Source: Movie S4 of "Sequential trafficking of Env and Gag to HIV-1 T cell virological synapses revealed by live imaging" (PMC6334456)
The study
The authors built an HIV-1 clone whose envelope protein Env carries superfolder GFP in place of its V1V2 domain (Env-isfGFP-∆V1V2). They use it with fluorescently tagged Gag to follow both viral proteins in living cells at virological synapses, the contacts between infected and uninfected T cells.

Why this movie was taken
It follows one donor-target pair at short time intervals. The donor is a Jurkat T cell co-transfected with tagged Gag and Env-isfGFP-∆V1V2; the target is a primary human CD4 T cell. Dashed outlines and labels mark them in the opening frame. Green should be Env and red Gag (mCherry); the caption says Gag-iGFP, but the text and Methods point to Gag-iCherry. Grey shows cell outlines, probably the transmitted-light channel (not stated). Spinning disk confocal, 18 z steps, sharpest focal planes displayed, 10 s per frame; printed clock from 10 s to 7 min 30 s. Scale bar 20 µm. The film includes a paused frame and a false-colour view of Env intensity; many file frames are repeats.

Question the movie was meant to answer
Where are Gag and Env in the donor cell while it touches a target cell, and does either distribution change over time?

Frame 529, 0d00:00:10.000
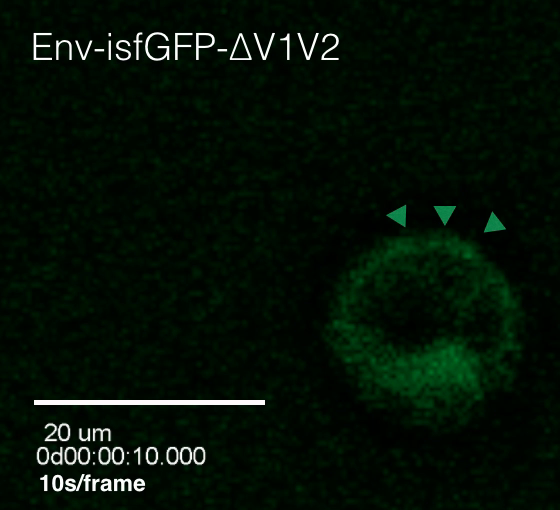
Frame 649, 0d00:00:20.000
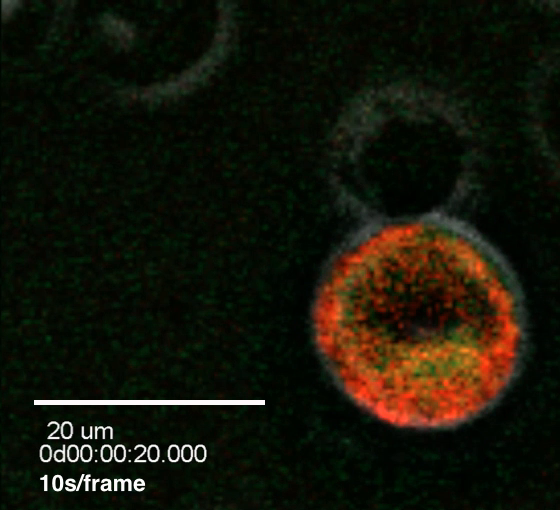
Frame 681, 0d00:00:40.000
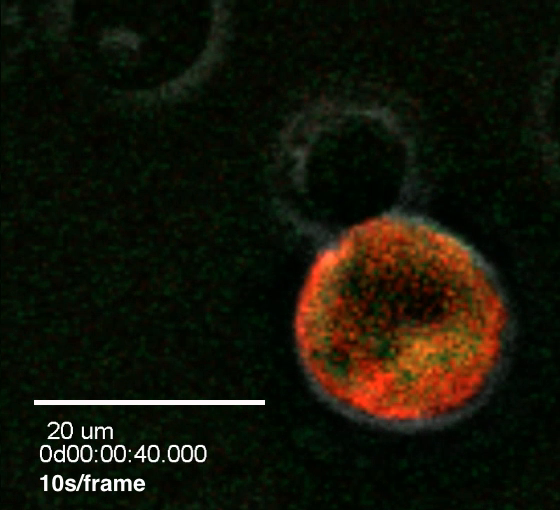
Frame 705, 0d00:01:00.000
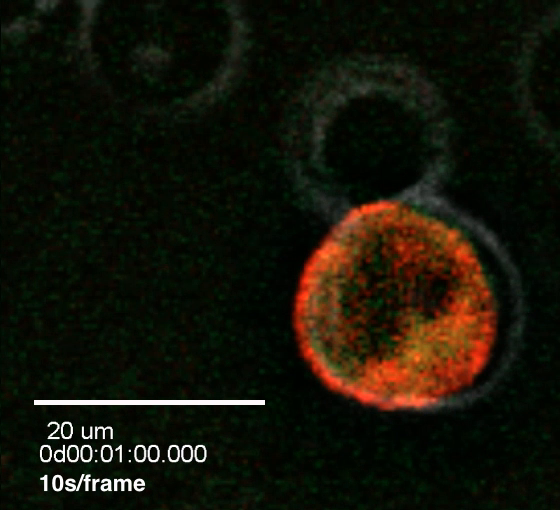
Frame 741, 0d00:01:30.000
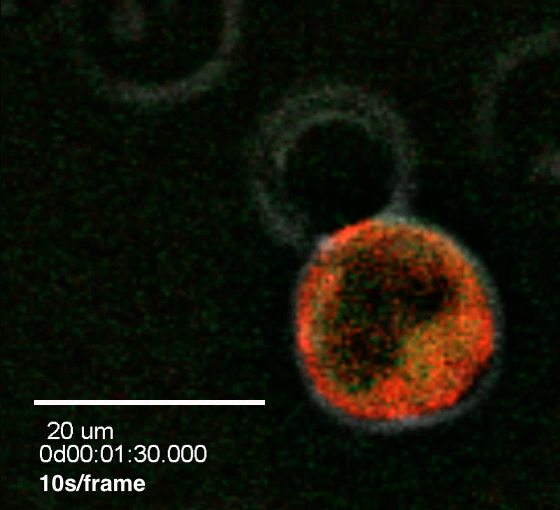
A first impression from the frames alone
Env and Gag may occupy the contact at different times: Env patches first, Gag later. Seen: at 0:10 Env has short denser stretches along the edge facing the target, clearest in the false-colour view, while Gag there is no brighter than the rest of the rim. At 7:20 this is reversed: Gag is brightest at the contact corner and Env shows no patch. Inference: surface Env may engage CD4 first, with Gag assembling later after that Env has dispersed, been endocytosed or fallen below detection. This would be a sequence rather than joint delivery. The notes treat the two observations separately and never put them together as an order of events. Weaknesses: Env is shown alone at only two times, its early patches are dim and could be ER or vesicles in thin cytoplasm, the contact may already have been old at 0:10, and Env fades during the film.

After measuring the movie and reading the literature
Env-before-Gag at contact: paper's own result
In one filmed cell pair the HIV protein Gag gathers late at the contact with a target cell, after an opening view in which the envelope protein was brighter on that side; the paper itself reports this order, and whether the envelope protein then leaves cannot be settled from this film.

When an HIV-infected T cell touches a target, the viral envelope protein Env can bind CD4, and Gag assembles particles there. The first reader compared an early and a late view of one pair and proposed a sequence: Env first, Gag later, Env gone.

What could not be tested comes first. No label separates surface from internal Env, the pair already touches when filming starts, no z-stacks are available, and only two times have Env alone. Everything below is one pair.

The Gag half holds. Following the contact through 44 of 45 time points, Gag there exceeded the reference rim by over 10% in 0 of 10 early, 2 of 14 middle and 17 of 20 late time points, while deeper Gag did not rise with it. Late Gag ranks in the top 3 of 24 rim windows in only 10 of 20, so it is a clear trend rather than a sharp button throughout.

The Env half is weaker. At 0:10 the contact window is the brightest of 24, 1.4 times the reference. Against it, by the same measure none of the next 9 time points is raised, the arc spreads beyond the contact, separate patches are not found again in place, and Env peaks about 0.35 um inside Gag. A fixed-depth measure does keep Env raised in 8 of 10 early time points. Internal Env in thin cytoplasm is possible.

Whether Env leaves is unsettled. The fixed-depth ratio falls with time (rho -0.46) and the contact ranks 10th of 24 at 7:20, as the first reader saw; the rim-peak ratio is flat (rho 0.01). Env between the two clean views was unmixed from merged frames with modest accuracy, and displayed Env dims by 48%. CD4 engagement, endocytosis and causation of Gag recruitment are untested.

Of 5 other movies opened, 0 gave a clean measured repeat. S5 looks compatible by eye, but arrows and exposure changes spoil measurement. S2 shows an Env crescent without Gag. S6 starts with buttons formed; S3 and S7 cannot test order.

The source paper states the sequence in its title, abstract, its sentence on this movie, the movie caption, Fig. 6 and Fig. 8, and suggests endocytosis or transfer for Env loss. Fig. S3 could not be viewed. A later paper repeats the order and tests an endocytosis mutant; another finds Env recycling while Gag stays.

So this is the paper's own conclusion. What is added is a caution: this film supports late Gag, early Env in one view, and leaves Env's departure open.

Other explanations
These overlap, so the percentages do not sum to 100.
1. Full sequence as in the paper, surface Env first and then removed: about 30% as an account of THIS film. For: shell Env falls (rho -0.46), Gag/Env ratio rises, contact Env rank 10 at 7:20; paper counts Env recruitment within 10 min in 42 of 45 events in other cells. Against: rim-peak Env flat and not raised in the 9 time points after 0:10.
2. Early Env arc is internal Env (ER or vesicles in thin cytoplasm): about 35%. For: depth, arc wider than contact. Against: the brightest window is centred on the contact. No ER marker.
3. Missing Env patch at 7:20 is mainly dimming: about 45%. For: displayed Env falls 48%, so a 13-unit excess would be about 7. Against: the shell ratio, insensitive to uniform dimming, also falls. Display scaling unknown.
4. Gag rise is shape or focus only (donor drawn into a corner): about 15%. For: brightest Gag is at the corner. Against: deeper Gag and rim-peak Env do not rise with it.

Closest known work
PMC6334456 (source, opened): same claim, same movie; nothing in the first reader's sequence is left as new. PMC8471404 (opened, passages): cites the source for Env preceding Gag; uses a biotin tag and the Y712A endocytosis mutant, which accumulates Env at the contact. PMC8781834 (opened, passages): replication-competent GFP-Env; Env exchanges at the synapse while Gag is largely immobile, and no obvious Env pre-accumulation before synapse formation; differs by showing sustained recycling rather than loss. PMC4270788 (abstract only): Env-CD4 adhesion first in a two-part process. PMC5068534 (abstract only): LFA-1 cross-linking as polarization trigger.

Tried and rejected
A channel-offset fit on merged frames (-5.5 px in y) was not used, because grey halo leaks into unmixed green at the top; the single-channel panels register to the merge within 2 px. Neither Env measure is clean: the shell assumes one depth, the rim peak picks up noise maxima, so both are reported. The first patch-noise test had arrowheads in its background and was redone: texture 5.6 in the contact rim, 3.9 in other rim, 4.9 in the perinuclear pool, so the rim is more textured than other rim but not clearly more than the pool. S5 rim numbers are spoiled by drawn arrows (Env 3.1 at frame 135, 1.6 at frame 657, a near-identical image without the arrow) and exposure changes. S2 numbers may include arrow pixels; only the false-colour crescent is used.

